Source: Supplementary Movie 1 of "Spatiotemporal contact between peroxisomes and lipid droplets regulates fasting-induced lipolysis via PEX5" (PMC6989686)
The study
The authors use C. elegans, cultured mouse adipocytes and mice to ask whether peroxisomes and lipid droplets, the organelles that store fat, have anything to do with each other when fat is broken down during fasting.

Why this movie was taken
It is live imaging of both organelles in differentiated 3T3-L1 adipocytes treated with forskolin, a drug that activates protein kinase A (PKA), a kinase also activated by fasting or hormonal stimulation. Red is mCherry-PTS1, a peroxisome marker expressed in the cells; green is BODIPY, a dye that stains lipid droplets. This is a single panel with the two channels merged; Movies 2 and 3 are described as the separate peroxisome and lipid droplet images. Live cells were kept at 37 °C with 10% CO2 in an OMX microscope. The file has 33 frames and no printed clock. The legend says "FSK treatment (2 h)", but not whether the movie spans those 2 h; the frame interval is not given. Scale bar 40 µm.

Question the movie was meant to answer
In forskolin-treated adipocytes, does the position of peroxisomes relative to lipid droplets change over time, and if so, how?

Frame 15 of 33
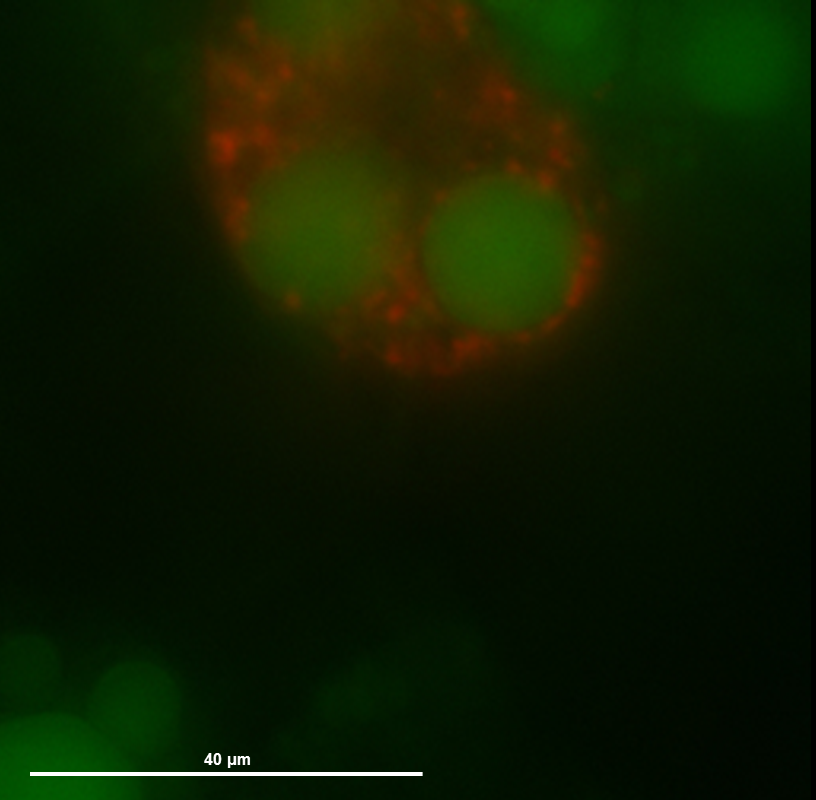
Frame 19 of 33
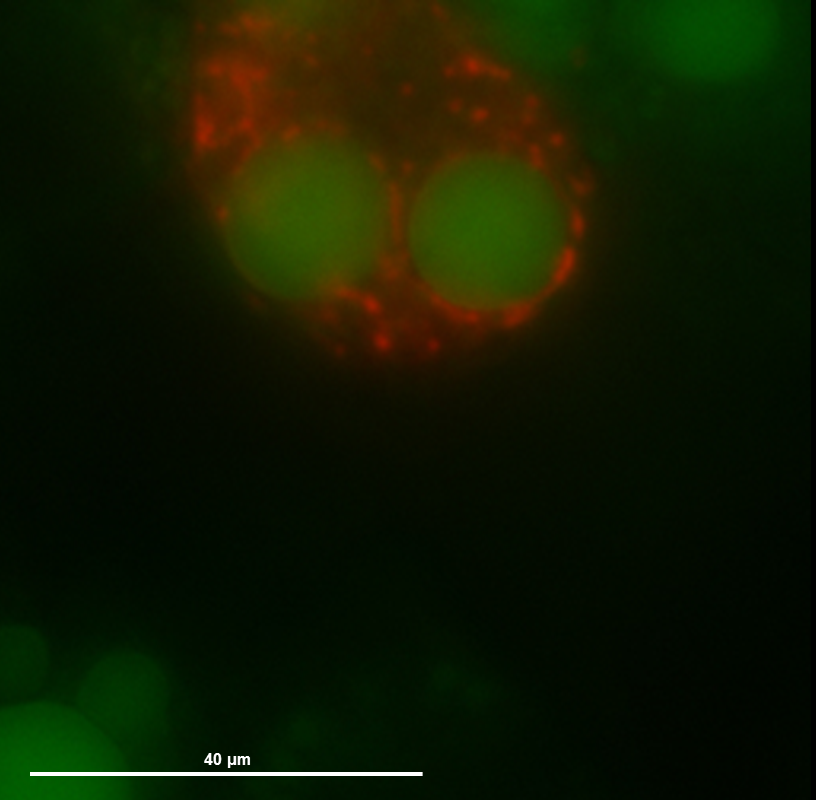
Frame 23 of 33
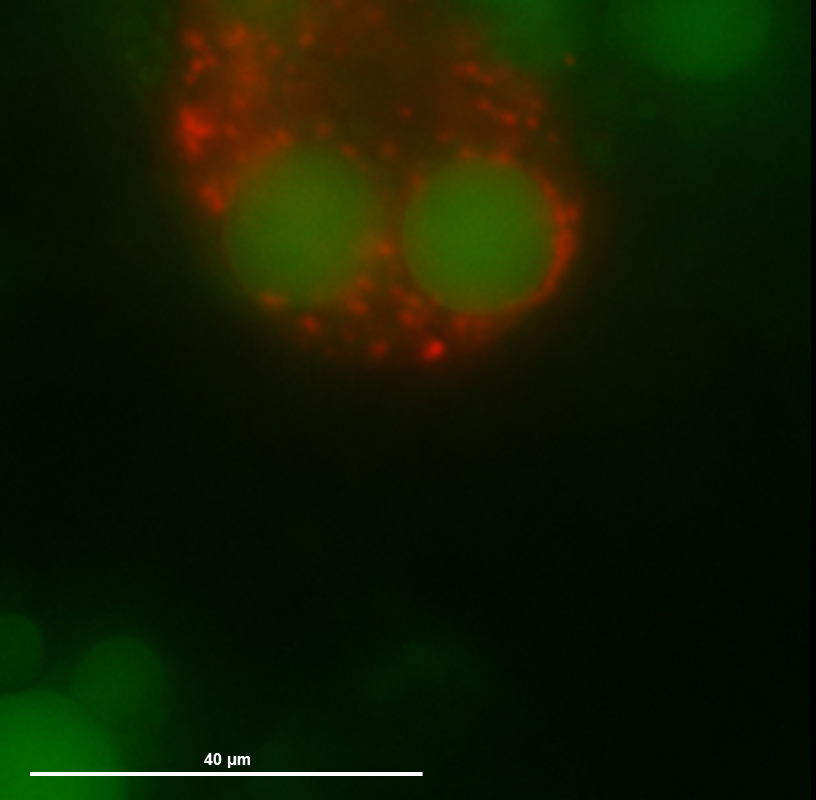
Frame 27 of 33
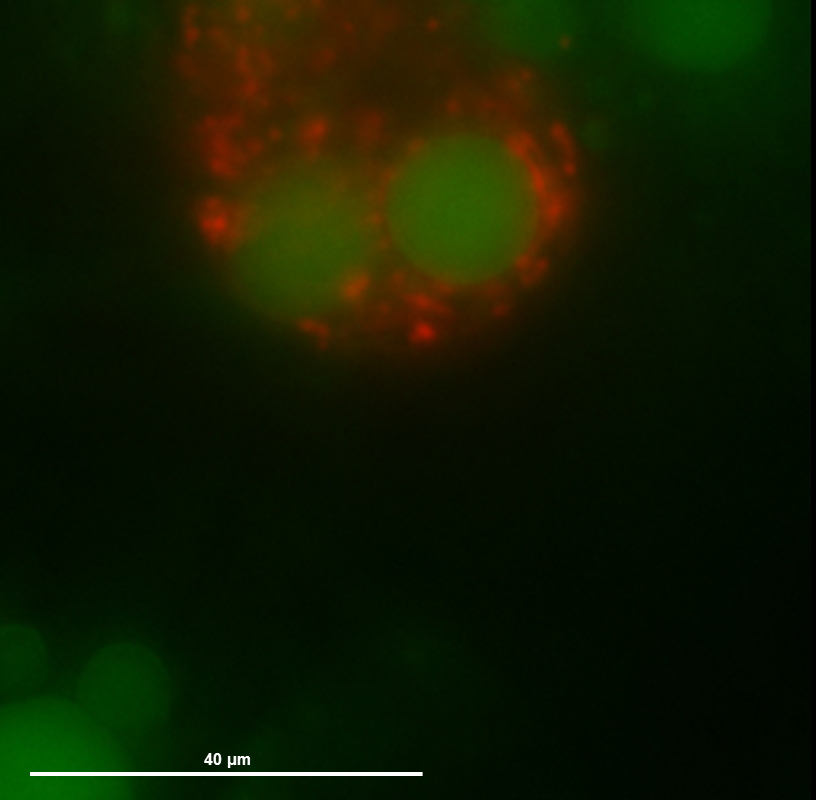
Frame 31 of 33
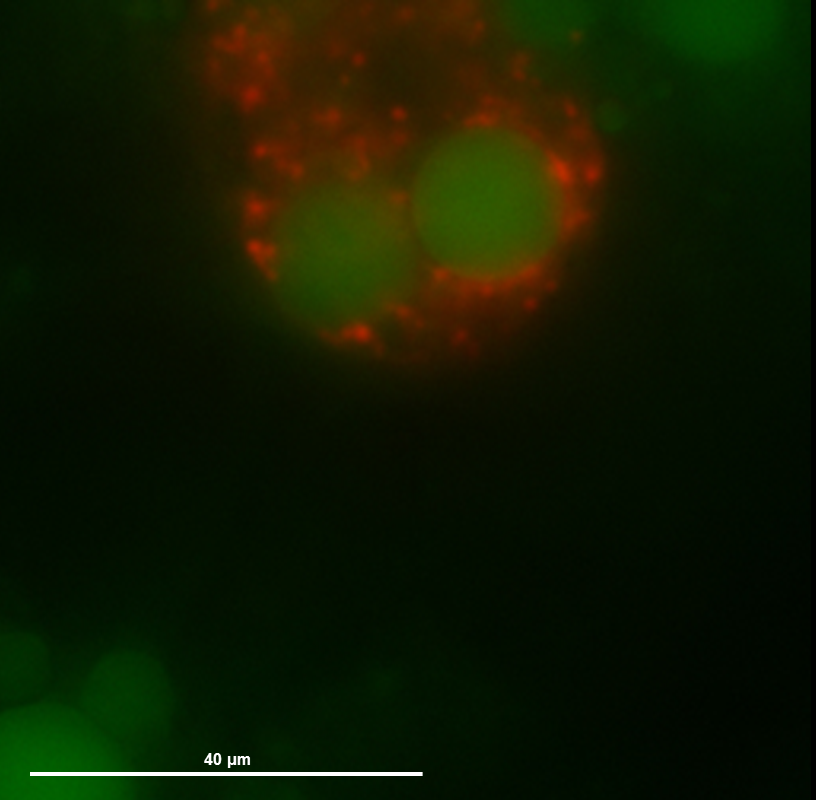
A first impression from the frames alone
Peroxisomes appear to repeat the same sequence three times: fill the droplet's underside, then shift to its outer side. Seen: mCherry-PTS1 signal builds under this droplet and then moves outward in frames 12-15, 18-25 and 28-33. The notes treat these as separate rearrangements, but the order is the same each time. Inference: the wedge below may be an entry site, with peroxisomes arriving there, being captured and then sliding or being transported along the surface. Random exchange would not favour one direction. Three episodes in one cell could still be coincidence.

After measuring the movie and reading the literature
Peroxisomes do not repeat a three-step droplet route
In one fat cell, peroxisome brightness alternates between the bottom and the outer side of one fat droplet, but only one of the three claimed episodes looks like a gradual shift around the surface, and frames taken minutes apart in one focal plane cannot show how the peroxisomes got there.

The claim was that peroxisomes in this forskolin-treated adipocyte three times filled the underside of one lipid droplet and then moved to its outer side, so that the wedge below might be an entry site. The decisive tests, fast z-stacks, microtubule disruption and an untreated live control, do not exist here; Movies 2 and 3 are the two channels of this recording.

I unrolled the peroxisome signal around the droplet in every frame. Brightness does alternate between underside and outer side. But a signal that alternates between two places gives the same order each time if every cycle is started at the same place, and a return leg is visible between frames 10 and 11.

One of the three episodes, frames 18-25, resembles a gradual shift (r=0.63). The first is a jump across an empty stretch of rim (r=-0.03). In the third the outer arc was already there, and its upper part dims as the lower right brightens (r=-0.25). The same test found strong planted slides in all three windows, though not weak ones. In the lower-outer sector forward and reverse matches are about equal. Underside signal does not lead; if anything the outer side leads (r=0.50, p=0.025 uncorrected).

Some results lean the other way. Over the whole rim, long windows favour the claimed sense, 7 starts against 1, or 5 against 3 after correction for the cell's turning. These windows overlap, the cell turns in that sense late in the movie, and the left droplet has no such window in either direction.

I first thought the room between droplet and cell edge explained the pattern. That is not established: the relation appears when the edge is drawn from the red channel itself (r=0.36-0.50), grows with the threshold, and vanishes with an edge from the green channel, itself a poor measure.

What is seen is a strong build-up on the outer side after frame 22, far larger than the loss below. It agrees with the recruitment the authors claim, and Supplementary Fig. 1f shows this arc at 120 min. Whether it is recruitment, movement along the surface or a change of focus is untested. By figure matching, frames are about 5-7 minutes apart (inference), while motor-driven peroxisomes could cover the distance in under a minute at a published speed cut-off.

So the alternation is real, the repeated route is not shown, and the entry site and capture are unsupported. This holds for one droplet in one cell. One suggestive episode remains.

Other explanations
1. Repeated capture below and one-way sliding (3%). For: episode 2; whole-rim excess 7 vs 1 (5 vs 3 corrected). Against: 1 of 3 episodes, no underside lead, jump in episode 1, reversed change in episode 3, slow sampling.

2. One real collective shift along the surface in frames 18-25 (about 20%). For: r=0.63, 0.61 after axis correction; 0.7-0.9% of all start/angle/direction templates do as well. Against: window chosen after looking; higher scores occur elsewhere in both directions (max 0.76 and 0.68); the part that spreads is the arc already at 12-36 deg, while the underside fades in place; left droplet shows none.

3. Room between droplet and cell edge decides where peroxisomes can be (not established; perhaps 25% as a contributor). For: with the edge drawn from red, rim signal follows gap at r=0.36-0.50, time-shifted maximum 0.26-0.31; frames 12-14 removed, 0.34-0.47; the gap closes to 0-5 px in frames 13-14. My first null, 0.12, left out one-frame shifts. Against: r rises with the red threshold, as a built-in link would give; with the edge from green it is -0.13 to 0.01 (though 26-80% of green gaps hit the limit, so this is a poor test); left droplet 0.17-0.41 from red, -0.17 to -0.07 from green. The gap at 45 deg is about as small in frames 15-23 (18-25 px) as in 24-26 (14-20 px), so it does not explain episode 2.

4. Cell turning carries the arc. For: droplet axis swings from about +8 to -24 deg in frames 22-32, the same sense. Against: in 18-22 the axis turns slightly the other way; correction barely lowers r. Part of the later shift only.

5. Focus change. For: left droplet dims relative to right (about 0.95 to 0.5), red rim median falls to 57-58 in frames 15-16. Against: right droplet edge sharpness varies little, 0.041-0.061. Cannot be excluded, least of all for the frame 14-15 jump.

6. Bleaching, saturation, splicing: green dims, the cell is not saturated and frames vary plausibly. Not a cause.

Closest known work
Nearest opened: PMC6989686 (source; passages and figures): same cell; recruitment of peroxisomes to droplets, reduced by nocodazole and KIFC3 knock-down in fixed isoproterenol-treated adipocytes. Left as new: at most a direction of movement round a droplet, which is not established here.

PMC7344225 (review; passages opened): peroxisome-droplet contacts, M1 spastin-ABCD1 tether, microtubule dependence. Differs: no travel round the surface in the passages read.

PMC5888202 (passages opened): peroxisome speeds, 0.24 um/s cut-off, 5.2% of control peroxisomes moving in a microtubule-dependent manner. Differs: not adipocytes, not droplets.

PMC6683741 (Chang 2019, spastin tether): tried, not in the open collection.

PMC4895713 (not opened, abstract start only): fungal peroxisomes and droplets mostly diffuse.

No paper on one-way sliding round a droplet appeared in 8 title-and-abstract searches; that is not proof of absence.

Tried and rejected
Cell-edge geometry as the main cause, held in my first draft: withdrawn after a threshold series, a green-derived edge and the left droplet. Its earlier null of 0.12 omitted one-frame shifts. Directional asymmetry with a block-flip null: even planted slides gave p=0.2-0.28, so only the size is usable (0.05 against 0.86-0.91). Frame-by-frame angular cross-correlation: recovered an imposed 10 deg shift, but many real pairs gave weak, scattered shifts. Frame-shuffled null for episode 2 (0 of 600): destroys autocorrelation; replaced by all starts, angles and directions. Movies 2 and 3 as replicates: same data.

